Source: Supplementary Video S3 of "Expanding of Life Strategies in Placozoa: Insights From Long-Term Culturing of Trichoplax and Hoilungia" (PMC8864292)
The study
The authors kept four placozoan species (haplotypes H1, H2, H4, H13) in culture for years, on algal biofilms or rice grains, and recorded body shape, feeding, locomotion, regeneration and non-sexual reproduction. Placozoans are flat, transparent, ciliated animals that glide on a substrate; besides fission they can produce "swarmers", small juvenile animals.

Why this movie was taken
It belongs to the part on vegetative reproduction and swarmers. It shows Trichoplax adhaerens (H1, Grell's strain), with no treatment stated, in a single transmitted-light view without fluorescent markers. One large flat animal is in view, with a small dark-rimmed round body within its outline. The paper does not identify the small oval particles around it. Frame interval, playback speed and scale are not given. Overall brightness and tint differ between the first and last frames.

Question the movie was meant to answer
How do the large animal and the small round body behave over time, and how do their positions relate to each other?

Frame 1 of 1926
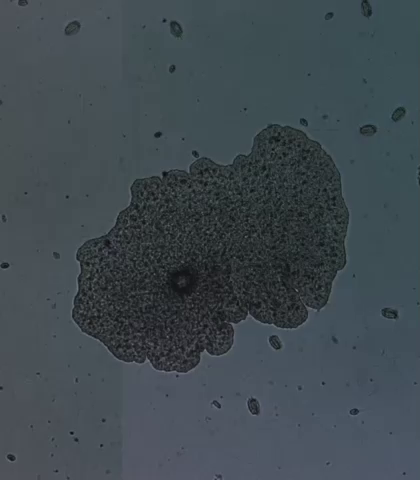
*Trichoplax* is a flat animal only three cell layers thick, with no muscles, neurons or fixed front end. From other work, a thin ciliated upper epithelium covers a middle layer of branching fiber cells, and a thicker lower epithelium carries the cilia that drive gliding, along with gland and lipid-rich cells that help digest food outside the body. Contractile epithelial cells let the outline change continually. The animal usually multiplies by pulling itself in two, but it can also release small, rounded swarmers. The movie asks whether the small round body travels with the large animal or moves independently of it.

Here the large animal is spread out against the substrate, and its thin tissue transmits light with a grainy texture from cells and their inclusions. Rounded lobes separated by clefts scallop much of its margin, suggesting that different parts of the edge are extending and retracting unequally; no narrow fission bridge joins two halves. The round body lies well inside the margin, nearer the deeply cleft side, with a dark, blurred rim and paler center. It could be a swarmer, probably thicker than the sheet or at another focal level, but one frame cannot show whether it is attached, enclosed, or simply above or below the animal.

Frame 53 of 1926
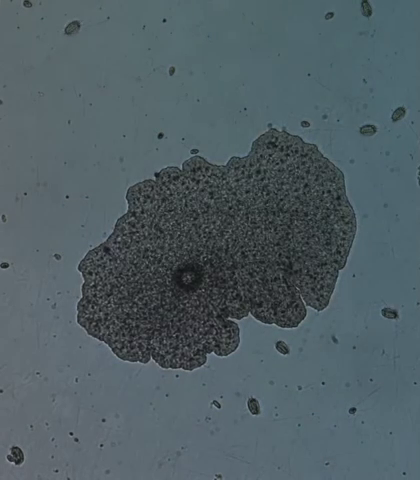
The animal is turning and shearing its sheet rather than gliding off as one unit. On the side holding the round body, the upper lobes shift one way, the lower lobes the opposite way and the outer end swings downward, a partial rotation. The far end swells slightly outward while its deep-cleft lobes barely move. Most surrounding particles stay put, so this is not drift of the view. In other work, lower-epithelium cilia step on the substrate without central control, so regions can pull in different directions; here, uneven ciliary traction probably combines with contraction and relaxation of epithelial cells, and a lower lobe edges toward its neighbour across a notch.

The round body shifts slightly toward the middle, about as far and in the same direction as the lower lobes beside it. It is therefore probably carried by the tissue, though attachment remains unproven. Some oval particles leave or enter the view, so these are probably motile microorganisms.

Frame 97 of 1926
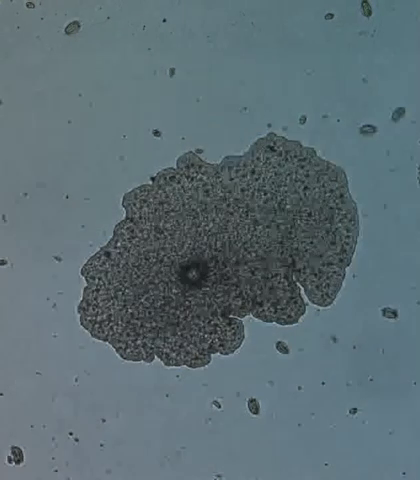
The animal now turns more nearly as a whole: its upper lobes keep moving toward the outer end on the round body's side, that end slips downward, the lower lobes move the other way, and the far end, fairly quiet before, swings upward. A gradual turn with little net travel fits ciliary traction acting in opposing directions on opposite sides, though no cilia are resolved. The sheet still deforms: the outermost lobe beside the deep cleft rounds out and pulls away from its neighbour, so the cleft opens. Epithelial relaxation or local ciliary pulling could each do this.

The round body keeps advancing toward the middle, roughly with the lower lobes but slightly farther inward. It is still probably carried, although stretching tissue or some slip could explain the difference.

Most large oval particles stay put here, so the earlier suggestion that they are motile is weaker; small particles near the upper margin shift, perhaps in ciliary currents.

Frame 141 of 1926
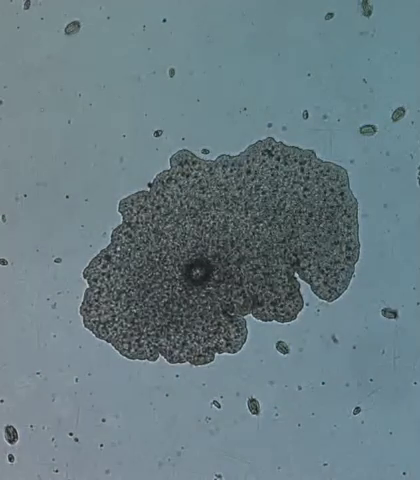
The animal keeps turning in place in the same direction: the upper lobes near the round body shift outward, the lower lobes move the opposite way, and the far end's lobe swings outward and up. This persistence suggests that the ciliary traction on opposite sides stays biased for a while rather than fluctuating randomly.

The sheet deforms as it turns. The deep cleft widens further as its two lobes separate, while the next notch along nearly closes as one lower lobe presses against its neighbour. A curved line inside the tissue there hints that the margins overlap, though fusion cannot be judged. The upper and lower margins also draw slightly together, probably through mild epithelial contraction.

The round body again moves with the lower lobes, about as far as they do. Rigid rotation would move it less than the rim, so internal shear or slip probably contributes.

One large oval particle far from the animal abruptly leaves its smaller neighbour, which again favours some of these being motile.

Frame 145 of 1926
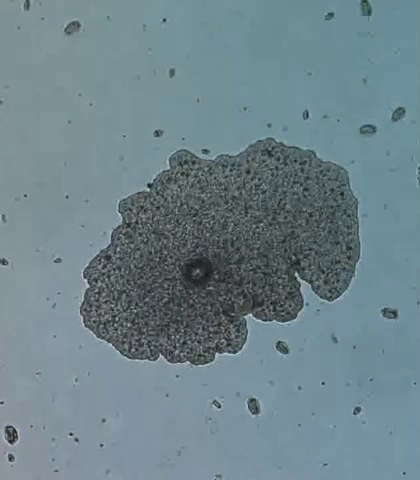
The animal does not visibly change its behaviour over these four frames. Its margin keeps nearly the same outline, with at most a hint of the upper lobes still creeping outward, too small to separate from frame-to-frame flicker. This means the turning and reshaping seen earlier are slow and build up over tens of frames, as expected if ciliary traction and epithelial tension act gradually, with no sudden contraction here.

The round body also stays in place relative to the lower lobes and the deep cleft, so it shows no quick movement of its own. That is compatible with it being carried by the tissue, but such a short interval cannot distinguish attachment from simply resting there. The curved line inside the nearly closed notch persists, so the two lobes probably still overlap or press together, with no sign of separation. The fine grain of the tissue shifts mainly through image compression and should not be read as cell movement.

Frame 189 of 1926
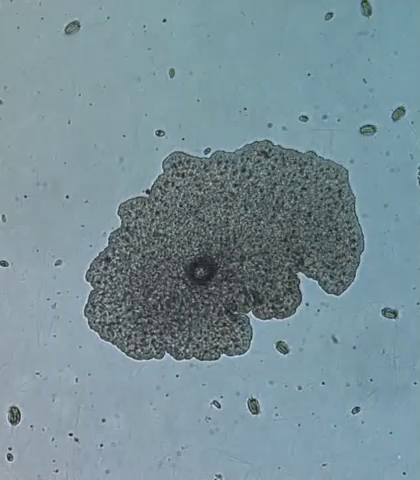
The animal keeps turning in the same direction, gradually and with little net travel: the upper lobes move toward the outer end nearest the round body, the lower lobes go the opposite way, and the far lobe swings outward and up. So the ciliary traction probably still has the same bias on opposite sides. The sheet stretches locally, as the deep cleft opens further while its inner lobe stays nearly still.

At the nearly closed notch, the lower lobe slides along its neighbour's margin, and the curved line gives way to a narrow slit reaching inward. The lobes therefore still have separate margins there, which argues against fusion. Just inside the notch the tissue shows alternating fine dark and light streaks and darkens slightly, so the sheet is probably starting to wrinkle where the lobes crowd together; a slight margin overlap could look similar.

The round body again advances with the lower lobes, by nearly the same distance, which supports passive carriage by the tissue without showing attachment.

Away from the animal, one oval particle pivots, another shifts and a third leaves view while most stay put, so some are probably motile.

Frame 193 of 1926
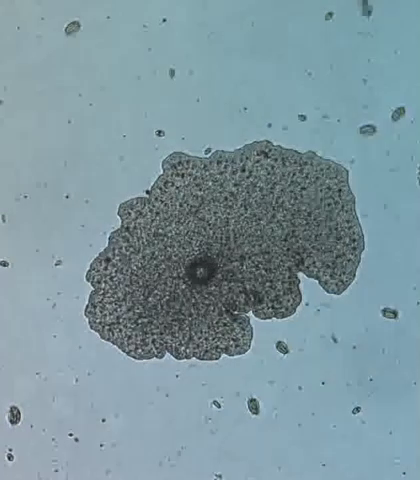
The animal does not visibly change over these four frames: its upper lobes, far lobe and deep cleft keep their positions, so the turn remains too slow to resolve at this interval. That again fits ciliary traction and epithelial tension that act gradually, with no fast contraction wave crossing the sheet, although such waves are known in *Trichoplax* from other work.

The narrow slit between the two lower lobes stays open and equally deep, so their margins remain separate, and the dark and light streaks just inside the notch persist, so the probable wrinkling there was not a momentary flicker. The round body keeps its place relative to these lobes and shows no movement of its own, which is compatible with passive carriage but cannot separate attachment from resting on or under the tissue. The softer grain and slight change in tint come from compression and the camera, and say nothing about the cells.

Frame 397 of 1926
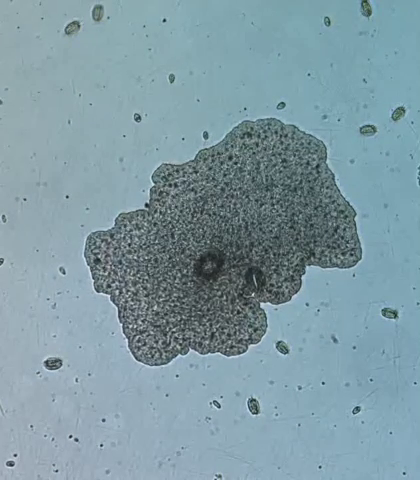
The animal keeps turning slowly in place with the same bias, by about 9° over the interval, so opposing ciliary traction probably persists, but its edge is being reshaped as it turns. The far lobe swings up and the deep cleft opens into a shallow corner, while the margin at the outer end draws in between two lobes. The outline also shrinks by about 3%, so mild epithelial contraction is probable.

The main new event is at the notch between the two lower lobes. The faintly dark tissue at its inner end gradually becomes a compact dark patch split by a bright slit. Probably the sheet is puckering or folding as the lobes shear past each other, with a thin spot or gap in the slit; a second round body cannot be excluded.

The original round body moves in the direction of the lower lobes, but less far, as expected for something carried nearer the center of rotation. Its dark rim and pale center keep their sizes, so nothing suggests that it flattens or changes its level. One oval particle travels past stationary neighbours, strengthening the case for motility.

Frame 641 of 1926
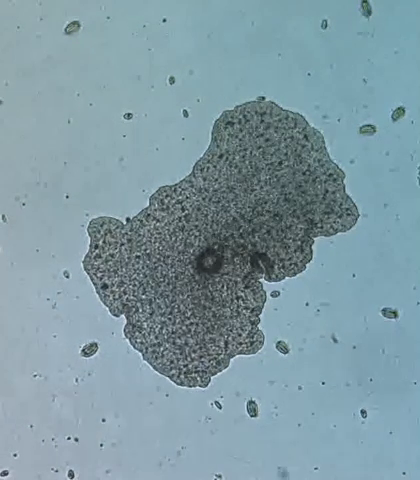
The animal keeps turning in the same direction while lengthening in two phases: the upper lobe bulges outward first and largely stops, then the opposite lower end stretches into a tapered lobe. Opposing traction by lower-epithelium cilia, with unequal relaxation of contractile cells, could produce this. The upper margin loses its steps and draws into a smooth concavity, mildly narrowing the animal's middle. This could be ordinary reshaping under tension, and is too slight to call fission.

The round body hardly moves while the dark patch swings partly around it, at a similar distance and by roughly the same angle as the rest of the sheet. It thus sits near the turning center, so staying still does not separate passive carriage from independence.

The bright slit now opens to the water through the notch, making it the cleft's inner end. The dark patch is therefore more likely thickened or folded tissue arching around the cleft than a second round body.

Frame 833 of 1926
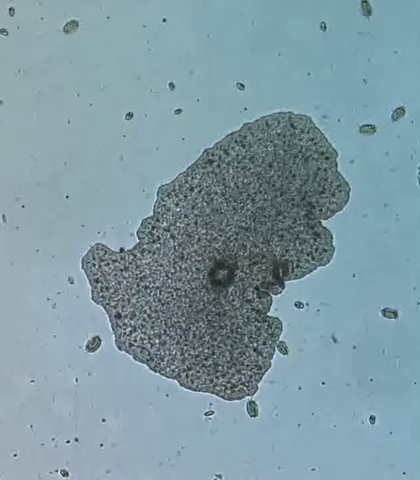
The animal keeps turning with the same bias but now also shifts toward its lower side, so traction from its lower cilia is probably no longer balanced. The upper margin fills out from concave to convex as the topmost lobe draws back, erasing the mild waist. This supports reversible epithelial reshaping rather than fission. The tapered lower lobe broadens and its margin smooths, while the notch beside the outer end deepens into a stepped corner.

The round body now moves with this shift. A dark inclusion near the outer margin swings around it by several degrees at nearly constant spacing, as points on a turning sheet would. This strengthens the case for carriage by the tissue, though the body could still lie above or below it.

Small rounded flaps crowd the mouth of the cleft and its bright slit becomes harder to follow, while the dark patch persists slightly farther from the round body. The margins there are probably buckling as neighbouring lobes press together.

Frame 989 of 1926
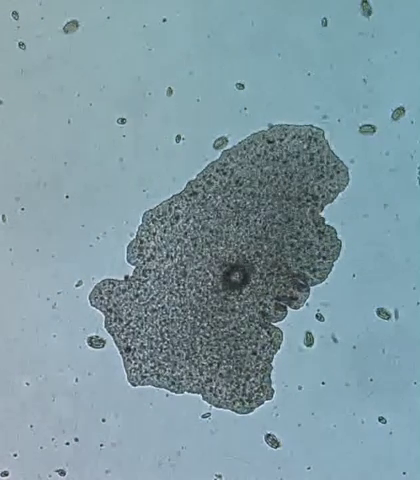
The animal keeps turning with the same bias while creeping toward its lower side, so ciliary traction is probably still unbalanced. The outer end on the round body's side swings down most, the opposite flank rises little, and the lower margin changes from a smooth diagonal to a cornered, stepped edge. The notch at the outer end narrows into a cleft as the lobe above it bulges outward, probably through local epithelial relaxation.

The puckered tissue moves out to the margin, where its crowded flaps spread into distinct rounded lobes with dark creases between them. These remain continuous with the sheet, which supports folding and partial unfolding rather than a second round body or a swarmer being released.

The round body moves the way the lower sheet turns, but the dark inclusion swinging around it is now somewhat farther away. Carriage remains likeliest, with tissue stretch or slip added. One large oval particle travels in from open water to the upper margin, further evidence of motility.

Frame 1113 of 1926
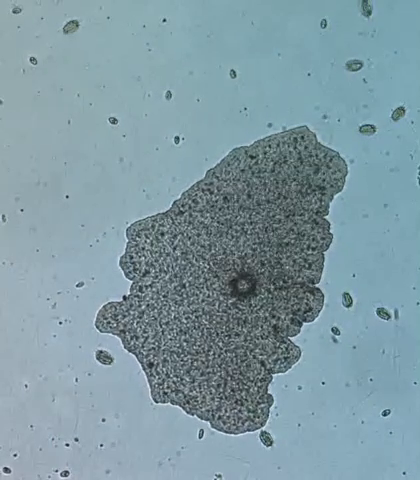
The animal keeps turning with the same bias and creeping toward its lower side, while its puckered flank unfolds. The crowded flaps spread into a scalloped edge, and the lobe below them pushes out and ends up as a distinct projection. The dark creases fade except for one line running inward toward the round body. Easing compression, with local ciliary pulling or epithelial relaxation, probably lets the sheet spread; this further supports folding over a second round body. Just above, the margin draws in and its large notch shallows, while the broad upper end narrows to a point, so shape change remains local.

The round body moves with the lower sheet. The dark inclusion swings several degrees around it but comes slightly closer, reversing the earlier separation. That fits tissue stretching and recoiling better than steady slip, so carriage remains likeliest, though attachment is unproven.

The large oval particle at the upper margin turns and travels back into open water, so its contact was transient and it is very probably motile.

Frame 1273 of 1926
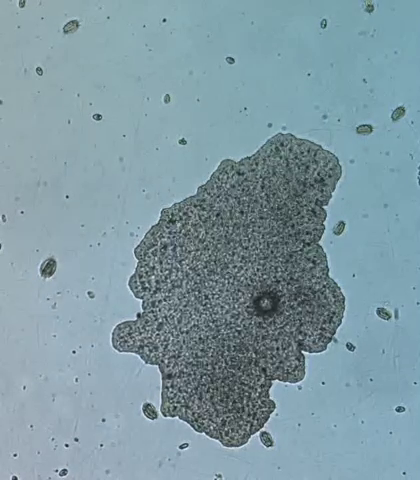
The animal keeps turning with the same bias and now also shifts toward its puckered flank, so the pull of its lower cilia is probably no longer balanced across that axis. This flank finishes unfolding: the dark creases and the line running to the round body fade first, then the last short clefts close. The small flap is absorbed into one broad, smooth lobe that pushes outward. The tissue there was therefore most likely compressed and folded, with no swarmer released and no lasting second body; a brief overlap of margins at the last clefts cannot be excluded.

On the opposite side, the upper shoulder draws in and the upper margin becomes stepped, while the narrow tip broadens, probably through local contraction and relaxation of epithelial cells.

The round body advances steadily toward the unfolding flank, keeping about the same distance from its edge, and the opposite flank moves similarly. This strengthens the case for carriage, but still not attachment.

One large oval particle visits the projecting lobe on the opposite flank and then leaves it to travel along the lower margin, again behaving as a motile organism.

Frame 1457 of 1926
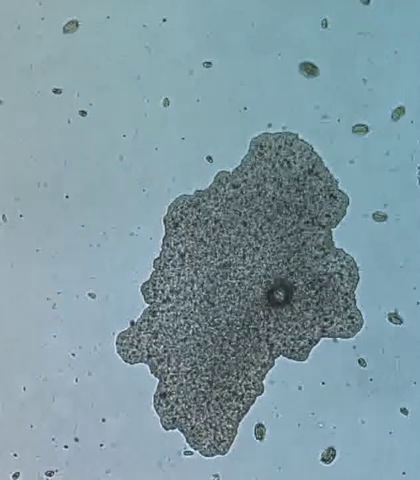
The animal still turns in the same direction, but only by about 5°, because its sheet is shearing and stretching. The flank beside the round body gradually pushes outward and upward, as the turn would carry it, and the upper end swings away from that flank. The lower end, which earlier moved toward the flank's side, now slides the opposite way and tapers. So the traction bias probably persists over most of the sheet but no longer includes its lower end. The tissue between flank and lower end draws into a straight diagonal margin as its steps smooth out, probably because groups of cilia pull apart and contractile epithelial cells take up the tension. The upper shoulder bulges down toward the pushing flank, so the small notches between them merge into one deeper indentation. The opposite upper margin draws inward, but its projecting lobe barely moves.

The round body follows the adjacent flank in both direction and approximate distance. It first moved down with the sheet and then up with the flank, and keeping pace through this change strengthens carriage by local tissue, still without proving attachment. Faintly darker tissue persists between it and that flank, so some thickening may remain after the unfolding.

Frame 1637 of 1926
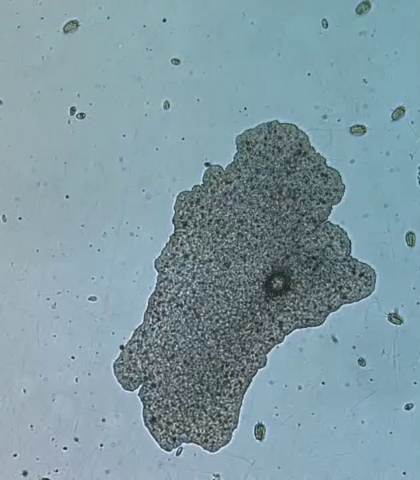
The animal's sheet keeps turning in its original direction, by about 8°: the flank beside the round body keeps rising, the upper end swings away from it, and the projecting lobe opposite slides toward the lower end, with a dark particle keeping pace at its edge. The prevailing traction bias of the lower cilia has therefore probably persisted, though not everywhere. The lower end does not join the turn; its tissue shifts toward the projecting lobe and spreads from a taper into a broad, notched end. Between the two, the notch gradually narrows to a cleft, without evidence of fusion. The flank meanwhile draws out into a pointed lobe and its lower margin smooths into a curve, as expected if contractile epithelial cells carry tension between parts pulling apart. The sheet as a whole lengthens by about 9% and narrows by about 6% at nearly constant area, so it is stretched rather than spread.

The round body drifts steadily in the flank's upward direction but less far than the margin below it. It keeps pace with the tissue immediately around it, so carriage still fits and the difference from the margin is probably local stretching.

Fine projections now show on several oval particles, which are probably ciliates.

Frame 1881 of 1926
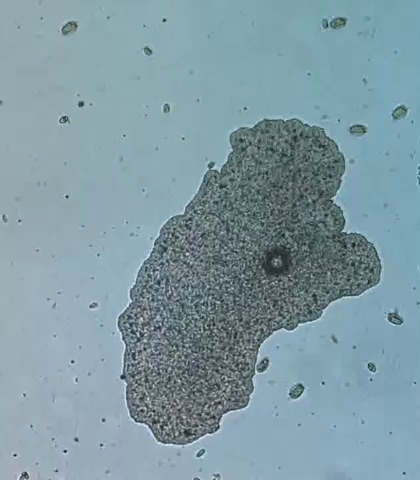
The animal still turns in its original direction, now faster and more nearly as a whole, by about 17°, because the lower end has joined in. Its dark inclusion slides steadily toward the flank beside the round body while that flank rises, the upper end swings away from it and the dark particle on the opposite edge moves down. Traction by the lower-epithelium cilia has therefore probably become aligned across most of the sheet.

The narrow cleft by the projecting lobe opens into a corner and then smooths out, so its margins had not fused; the lobe is absorbed as epithelial tension redistributes. Nearby margin bulges outward, and the pointed flank rounds up, squeezing the small lobe between it and the upper shoulder. The outline spreads by about 4%, probably as contractile cells relax.

The round body moves with the rising flank by a similar distance, again favouring carriage without proving attachment. Its rim and pale center keep their sizes, and it shows no sign of release.

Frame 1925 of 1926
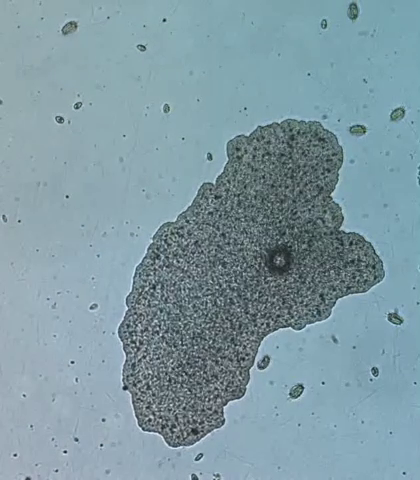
The animal keeps turning in the same direction without net travel, by about 4°, so traction by the lower-epithelium cilia probably stays aligned across most of the sheet. The lower end and its dark inclusion swing toward the round body's side, the upper end's near corner swings away, and the dark particle on the opposite edge moves steadily down with the tissue. The flank beside the round body now extends slightly outward rather than rising, while the step near the lower end sharpens, probably through local epithelial contraction and relaxation.

The round body shifts only slightly, in the same direction as the margin below it but less far, as expected near the turning center. Across the movie it stays within the outline and moves with the tissue around it, while its distance from the dark particle on the opposite edge has nearly doubled, mostly through stretching of the sheet between them. Carriage is the best reading, but this does not show attachment, its layer, or whether it is a swarmer; neither release nor fission occurs. Another probable ciliate swims away from its stationary neighbour.

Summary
*Trichoplax* moves without muscles or neurons. In other work, cilia of the lower epithelium, which can beat in any direction, drive crawling (PMC10089153), while contractile epithelial cells reshape the sheet, so local forces can produce coordinated turning or shear. Neither is resolved here, and times are frame numbers only.

From 1 to 397 the animal turned slowly and shrank by about 5%, opening its deep cleft while two lower lobes pressed together. The tissue there wrinkled faintly by 189 and puckered by 397, and by 641 the sheet had lengthened and a dark fold arched around the cleft. It then crept toward its lower side and unfolded almost completely by 1273. Shear and stretching dominated around 1457, when the lower end stopped following the turn, before it rejoined by 1881. By 1925 the outline was about 13% larger than at 397.

The turn kept one direction throughout. The tissue rotated by about 100° in total, and a dark particle on the margin passed from above the round body to beside it to below it, about 120° around it. Neither fission nor swarmer release occurred.

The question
The movie answers partly. The round body always stays within the animal's outline and moves with neighbouring tissue: with the lower lobes up to 189, hardly at all near the turning center at 641, then with the adjacent flank through 1273 and 1457 to 1925. Passive carriage is the best reading. The distance from the round body to the margin particle roughly doubles between 641 and 1925, yet from 641 on the body shifts by less than its own radius relative to the tissue immediately around it. Stretching of the sheet therefore accounts for most of that change, and a small slip cannot be excluded. A single focal view cannot show attachment, whether the body lies above, within or below the sheet, or whether it is a swarmer.

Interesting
First, the animal kept one turning sense throughout, despite shear and changing shape. In other work, *Trichoplax* passes between ordered gliding, ordered rotation and disordered movement (PMC10089153), so this may be one long bout of rotation. Neighbouring ciliated cells may align their traction mechanically, or the animal may have a handed bias. The persistence is clear; the cause is a guess. Tracking many animals and imaging their cilia from below would separate these.

Second, pressed lobes puckered into a dark fold, then spread again without visible fusion. The epithelium may store compression reversibly, and its margins may resist joining. Folding is likely, lack of fusion fairly likely, and the mechanics uncertain. Confocal sections with membrane labels, and blocking contraction, would test this.

Third, the sheet stretched unevenly: along the line from the round body to the margin particle, tissue near the body was drawn out about threefold from 641 to 1925, while tissue near the margin lengthened little. The inner sheet may be more compliant, or it may lie where groups of cilia pull apart. The uneven stretch is fairly clear, but the cause is a guess. Tracking labelled cells around the body, with focus stacks to locate its layer, would help decide.

